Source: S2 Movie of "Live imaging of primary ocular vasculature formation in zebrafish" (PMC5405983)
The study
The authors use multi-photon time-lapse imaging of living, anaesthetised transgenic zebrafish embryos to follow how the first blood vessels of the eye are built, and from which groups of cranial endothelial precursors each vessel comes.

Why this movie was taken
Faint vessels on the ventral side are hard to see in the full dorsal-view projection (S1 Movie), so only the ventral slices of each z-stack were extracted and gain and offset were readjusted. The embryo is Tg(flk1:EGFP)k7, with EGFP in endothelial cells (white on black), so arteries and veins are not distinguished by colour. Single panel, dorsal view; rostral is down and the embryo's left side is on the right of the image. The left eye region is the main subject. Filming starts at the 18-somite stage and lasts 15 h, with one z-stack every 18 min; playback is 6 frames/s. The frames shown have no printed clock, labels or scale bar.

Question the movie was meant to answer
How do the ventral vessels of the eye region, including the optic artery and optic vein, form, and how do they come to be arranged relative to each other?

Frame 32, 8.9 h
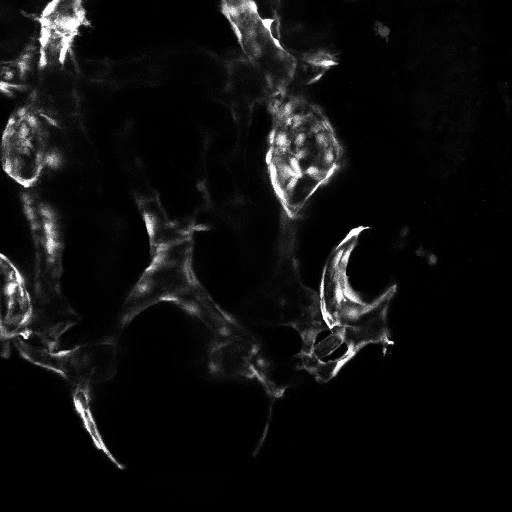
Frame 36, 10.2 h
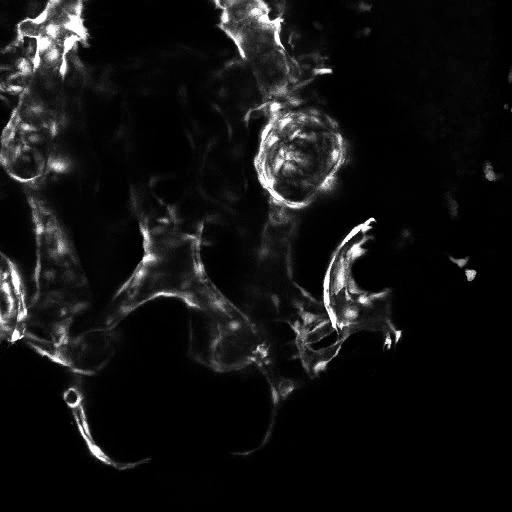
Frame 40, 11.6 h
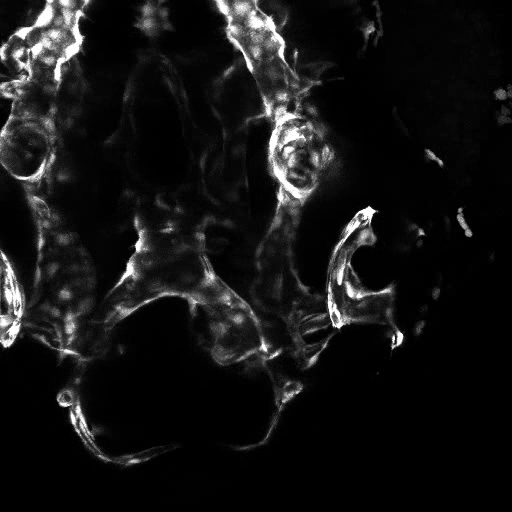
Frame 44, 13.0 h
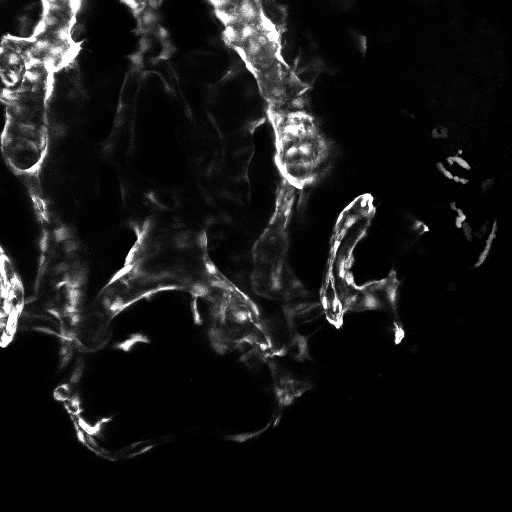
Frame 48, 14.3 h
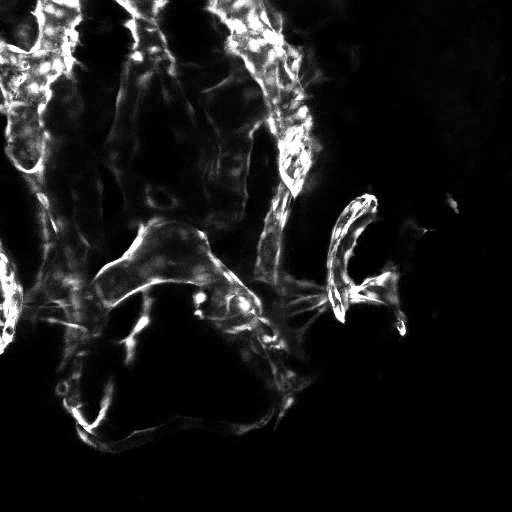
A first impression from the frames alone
A round dark-centred compartment appears repeatedly at the sac's outlet. Seen: a closed compartment rounds up at the rostral pole at 9.2-9.5 h and is absent at 10.2-10.9 h. A small ring sits at the same place at 11.2 h, and a distinct ring appears again at 13.6-14.0 h. The notes read the first disappearance as a septum opening and the 11.2 h ring as a transient compartment. Recurrence at one place suggests something more lasting: a branch or outlet orifice seen end-on, a septum or cell that repeatedly closes the outlet, or a lumen compartment that collapses and refills. This weakens the simple one-way lumen-fusion account.

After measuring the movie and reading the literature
Dark rings in a forming fish head vein
At the front tip of one forming head vein in one zebrafish embryo, a dark round pocket is outlined for about an hour and smaller rings appear near the same tip later, but the flattened movie cannot show whether they are one lasting structure, a vessel opening or walls overlapping by chance.

The tests the recurrence claim needs most cannot be run: there are no z-stacks to separate depths and no marker to tell lumen from tissue gap. A third, blind detection of the rings against dark spaces elsewhere, was run and did not support it: two detectors scored ring-free frames and the other vein as high as ring frames.

What is seen is narrower. The sac is the vCAC, or primordial midbrain channel, from which the optic vein grows; the movie projects only ventral slices. In one of two veins, in one embryo, three ring episodes occur. In frames 32-34 a dark basin 30-34 px wide is closed caudally by cells and a thin bar. The bar's median brightness falls from 227 to 48 between frames 33 and 36 while the basin stays dark to frame 37. That suggests the bar was lost or moved while the space remained. Against a clean opening, brightness of the bar relative to the centre does not fall between frames 35 and 36; after frame 37 the centre brightens, so later refilling is not excluded.

The next episode is one frame (39), with a bright centre and a bar score below several ring-free frames. The last, frames 46-47, is 12-14 px wide and partly clipped. With hand-placed centres, episodes 1 and 3 supply the 5 of 16 left frames with a bar score of at least 2.8; 1 of 18 right frames also reaches it. Episodes 1 and 3 lie at a similar distance from the retreating tip, which favours a shared site; size and image position differ.

My inference is that episode 1 was a partly walled space changing as an endothelial network became one channel (about 0.5), and that the three are not one lasting structure (about 0.55). An optic-vein mouth is unlikely for ring 1, because the ring is gone when the neck measures widest, but ring 3 has about the neck's width. Lumen and gap are not separated for ring 1.

None of four other movies opened can test it. Fig 4G prints the first hole, but the drawing fills it in and the text does not mention it. The nearest opened paper reports transient folds and pillars in the caudal vein plexus, 26 of 78 disappearing. What is left is a possible instance in another vein, too thin to challenge simple lumen fusion.

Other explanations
1. Purely projection or a shifting dorsal cutoff. For: partial stack, late overlap and clipping. Against: episode 1 changes smoothly over frames 32-35. About 0.2 as sole cause.
2. Optic-vein mouth seen end-on. For: the OV leaves at this pole. Measured OV neck width is noisy (9-36 px); at 33-34 it is 21 and 14 px, narrower than ring 1 (30-34 px); at ring-free 36-38 it is 33-36 px. Against: the ring is absent when the neck looks widest. But ring 3 (12-14 px) is close to the neck width at 46-47 (19, 14 px), which goes against my dismissal for ring 3. About 0.1.
3. Pillar or intercapillary gap. Ring 1's centre (10-13) is only slightly above tissue just medial to the sac (about 1-6), so lumen and gap are NOT separated. Ring 3's centre (52-62) is well above nearby tissue (5-7), against an open gap, though glow from clipped walls could do this. About 0.15.
4. One septum or cell repeatedly closing the outlet, or collapse and refill. For: episodes 1 and 3 share tip distance and bar score. Against: size, a 4 h gap, basin still dark at 35-37. A refill after frame 37 is not excluded, because the centre brightens at 38-40. About 0.1.
5. Unlabelled round cell or cell cluster in the lumen: untested, about 0.05.
Judgements; causes may differ between episodes.

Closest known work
Nearest opened: PMC10706262 (passages). In the zebrafish caudal vein plexus, intraluminal folds and pillars arise during lumen formation or expansion, and 26 of 78 pillars disappear between 32 and 48 hpf, many by merging with a wall or mesh. Same: transient endothelial bars and holes in an embryonic vein. Different: another vein, defined pillars, blood-cell marker. Left as new: only a possible example at the ventral PMBC pole, in one vein of one embryo.
PMC4406013 (passages): ocular vessels traced from the PMBC; passages returned describe no PMBC septum or ring.
PMC6026200 and PMC4401649: not opened, search results only; caudal plexus intussusception and subintestinal vein pruning.

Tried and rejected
Two blind detectors did not discriminate; an earlier one misplaced the tip and is discarded; some leak-test seeds fell outside the ring (29-33, 47-50). Hand-centred bar test: kept as partial support, against episode 2. My earlier statement that the basin stays dark through frame 38 is withdrawn: shown only to 37. My earlier use of ring-centre brightness against a tissue gap is withdrawn for ring 1. Correlation drops as evidence of a local event: weakened by an equal drop in the right sac. S1, S3, S4, S5 not usable for this pole. Yolk-cell elongation as a flow clock: too few objects, not used.

